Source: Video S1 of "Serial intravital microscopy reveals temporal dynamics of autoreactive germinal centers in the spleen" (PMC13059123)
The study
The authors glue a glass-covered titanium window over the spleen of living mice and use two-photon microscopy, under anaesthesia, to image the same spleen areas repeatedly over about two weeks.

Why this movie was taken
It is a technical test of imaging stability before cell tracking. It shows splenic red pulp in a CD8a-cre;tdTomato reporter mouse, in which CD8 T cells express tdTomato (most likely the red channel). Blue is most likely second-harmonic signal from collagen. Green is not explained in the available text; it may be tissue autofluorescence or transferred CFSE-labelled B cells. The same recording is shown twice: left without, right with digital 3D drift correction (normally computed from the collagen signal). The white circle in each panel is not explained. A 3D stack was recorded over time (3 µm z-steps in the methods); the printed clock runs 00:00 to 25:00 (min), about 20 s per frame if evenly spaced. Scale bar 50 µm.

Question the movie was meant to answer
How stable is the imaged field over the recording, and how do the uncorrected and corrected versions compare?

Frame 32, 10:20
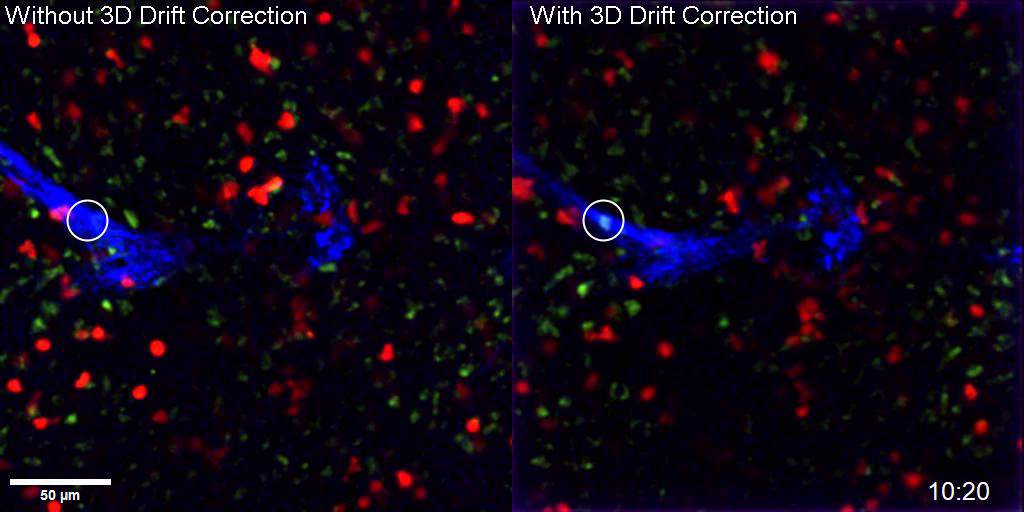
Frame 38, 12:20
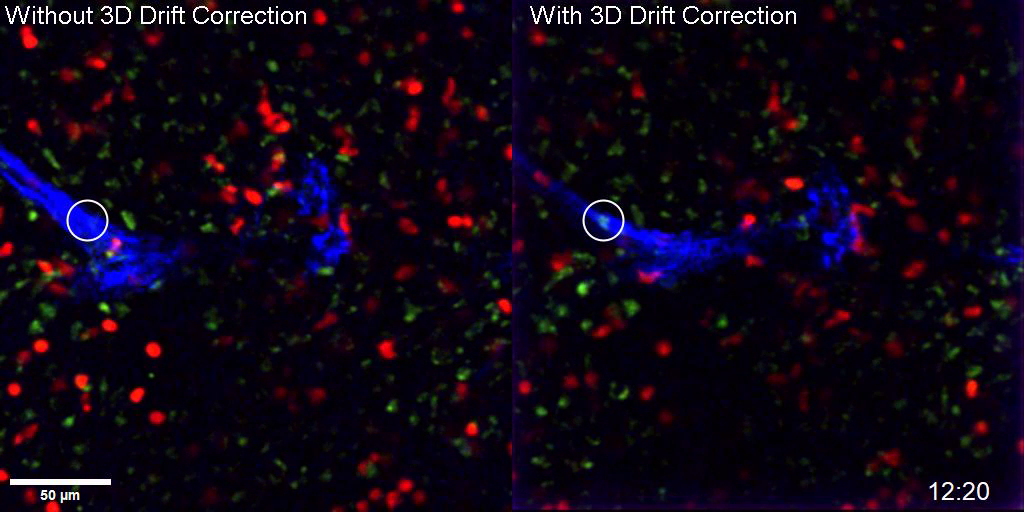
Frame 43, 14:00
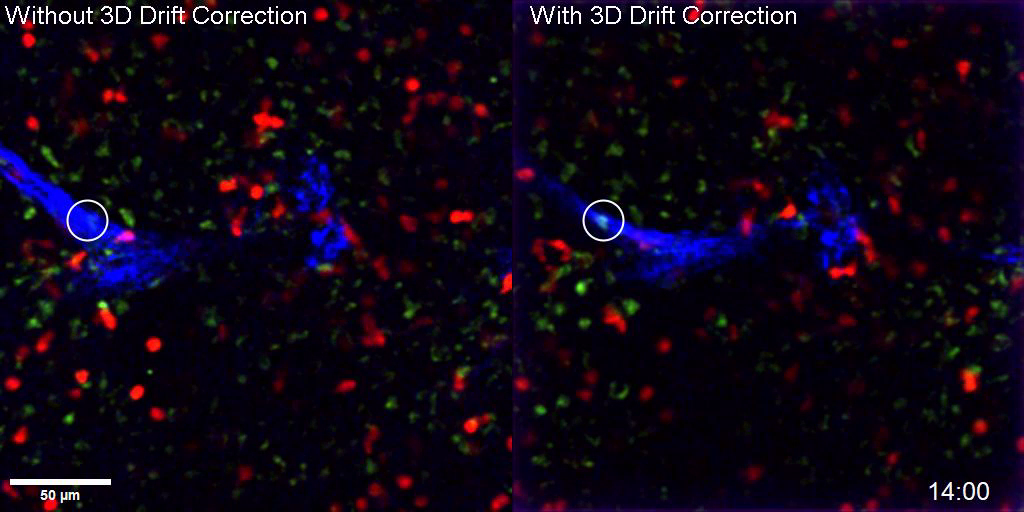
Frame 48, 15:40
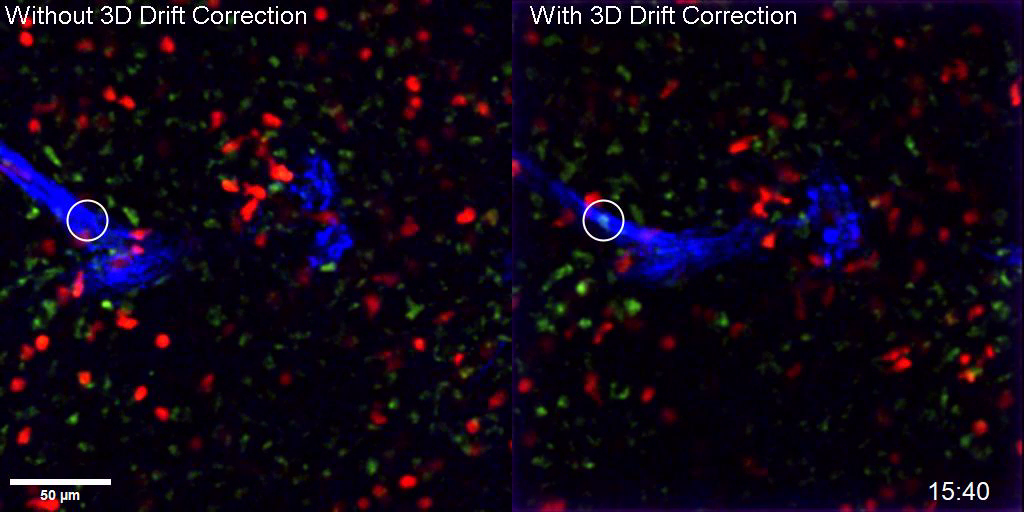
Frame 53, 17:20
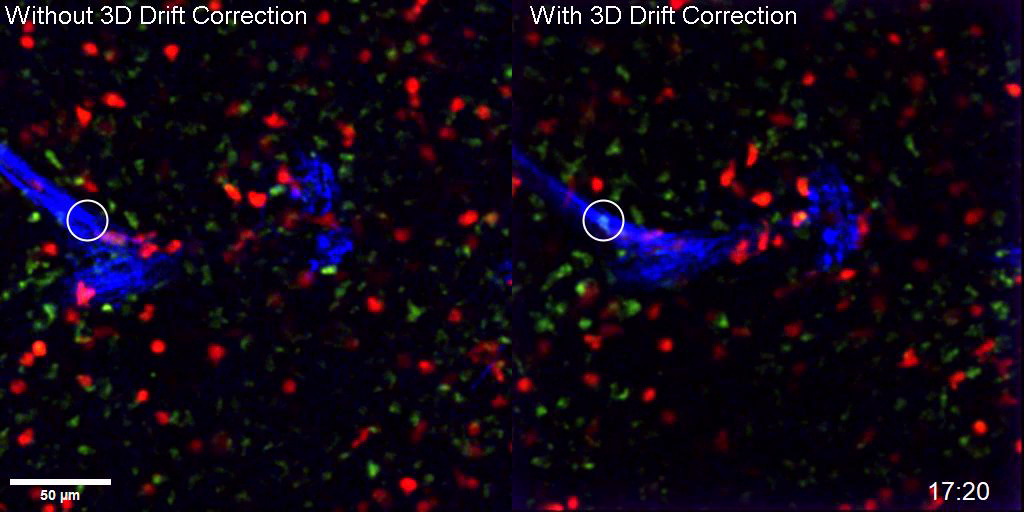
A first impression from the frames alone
One autofluorescent body may be a sticky site where T cells repeatedly park. Seen: at about 10:00-11:20 a T-cell signal overlaps a body in the unexplained channel here and gives a mixed signal. From about 17:00 to 25:00 a pair of T-cell bodies stays at nearly the same place next to what looks like the same body, while neighbours come and go. The notes explain the gap as a crossroads of brief contacts, and a pair lasting about 8 minutes does not fit pure traffic. Established: T cells slow or stop on antigen-presenting or adhesive cells. Inference: a macrophage or dendritic cell may anchor T cells here and help form the clumps. A narrow reticular pocket would look similar.

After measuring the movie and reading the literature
Parked spleen T cells near an autofluorescent body
In one movie of living mouse spleen, T cells do sit still for minutes beside one green body, but in the same uncorrected view 13 of 19 long-parked spots are more than 20 µm from any bright green body, so holding by such bodies is not shown, although a few spots in the corrected view leave it open.

The proposal was that one green body, perhaps a macrophage, holds T cells beside it. The tests that would decide it, 3D distance in the full stack and stains for macrophages and stroma, cannot be run on this single-plane movie. What can be run is a dwell test, and it does not support the idea, with one adverse result described below.

The basic sighting is real for one body in one movie. In the uncorrected panel the body stays in place from about frame 22 to 76. One T cell lies over it at frames 29-37 and leaves. Two T cells sit nearby from frame 48 to about 70, but only one of the two is adjacent, at 10 µm centre to centre; the other is 20 µm away. The adjacent cell had probably been there since about frame 15, if its identity held through an early clump. A gap of 1-3 µm is seen in most frames from 48 to 64, and the cell later moves off. The body seems to appear because the uncorrected plane drifts in depth; it is essentially absent at that position in the corrected panel.

Long parking is common here. With printed marks masked, 19 spots in the uncorrected panel hold a T cell for at least 8 minutes. Four of 19 lie within 11 µm of a bright green body, which is chance, and 13 of 19 are more than 20 µm away. Seven of 30 bright bodies have a long dwell nearby, against 23% of local random points; without this body it is 6 of 29.

Against this, the corrected panel leans towards association: 5 of 31 bodies against 12% (not significant), 2 of 3 eight-minute spots near a body (p=0.085), and 4 of 8 five-minute spots (p=0.04), over several settings without correction. The site is in the top 0.6% of the panel for occupancy, though top 5.4% within its gap, and it was chosen by eye. Steps within 6 µm of bright bodies are more often slow (45%) than at 11-20 µm (26%), yet 42% are slow at 20-40 µm. Power is weak if few bodies are sticky.

My earlier tests counted the printed circle as a parked spot; a check replaces them.

Figures 1 and 2 and the text show no such contact, and the supplement was searched by keyword. Two other movies cannot test it. Rounded, immotile T cells in the red pulp are already published (PMC7237890). I infer chance proximity of a sessile T cell, about 70%; a shared niche, 20%; a true anchor, 8%.

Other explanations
1. Shared local niche (reticular pocket or perivascular stroma beside collagen), about 20%. For: occupancy here is only top 5.4% within the gap, and already top 1.9% of the panel at f1-20 before the body is clearly visible; T cells latch onto perivascular stroma in PMC7237890. Against: stroma unstained.
2. True anchoring by this body or a minority of such bodies, about 8%. For: 1 body with T cells on several sides over time; the corrected-panel counts above. Against: gap in most frames f48-64, no dwell excess in either panel (7 of 30, 5 of 31).
3. Green body is a CFSE B cell, about 2%: the text introduces the transfer after Video S1, and the body is fixed about 18 min.
4. Bleed-through makes the green signal: rejected for this body, which is bright where red is low.
5. Z-drift alone makes the parking: not the whole cause. Sessile cells persist in the corrected panel (3 real spots), though far fewer than the 19 in the uncorrected panel; I cannot explain that difference.

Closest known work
PMC7237890 (opened, passages), nearest: T cells in marginal zone and red pulp mostly rounded and immotile, a minority latch onto perivascular stroma, red-pulp autofluorescence attributed to resident macrophages. Same: sessile T cells among autofluorescent cells. Differs: pan-T reporter; no dwell-versus-macrophage measurement in the passages read. Left as new: only the unproven idea of holding by one body.
PMC13721799 (opened, passages): red-pulp lymphocytes slower than white-pulp ones; transferred cells, three-photon.
PMC3063765 (opened, passages): effector CD8 T cells slow in Listeria foci, with antigen-independent and antigen-dependent parts, and contact subcapsular DCs; infection.
PMC8442869 (opened, passages): memory CD8 arrest in red-pulp monocyte clusters on antigen recognition; recall infection.

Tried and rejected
(1) First dwell test: 62% of 13 bright bodies against 30% of random points. Rejected: leaked red signal can count as a body, and random points came from the whole panel. (2) Second test, 33% of 30 against 29%: its mask was off-centre, so the printed white circle counted as a parked spot in both panels. My earlier figures '20 spots, 5 within 11 µm' and corrected '3 of 4, p=0.015' contain that artefact. Replaced by a check, which lowers both. (3) Speeds in a check used leak-prone bodies; a check replaces them. (4) Positive control: planted sticky bodies found with power 0.60, 0.77 and 1.0 at 20%, 30% and 50% (old mask). (5) No duplicate or spliced frames. A check failed on a syntax error. All distances are 2D; tracks merge in clumps; one movie, one mouse.

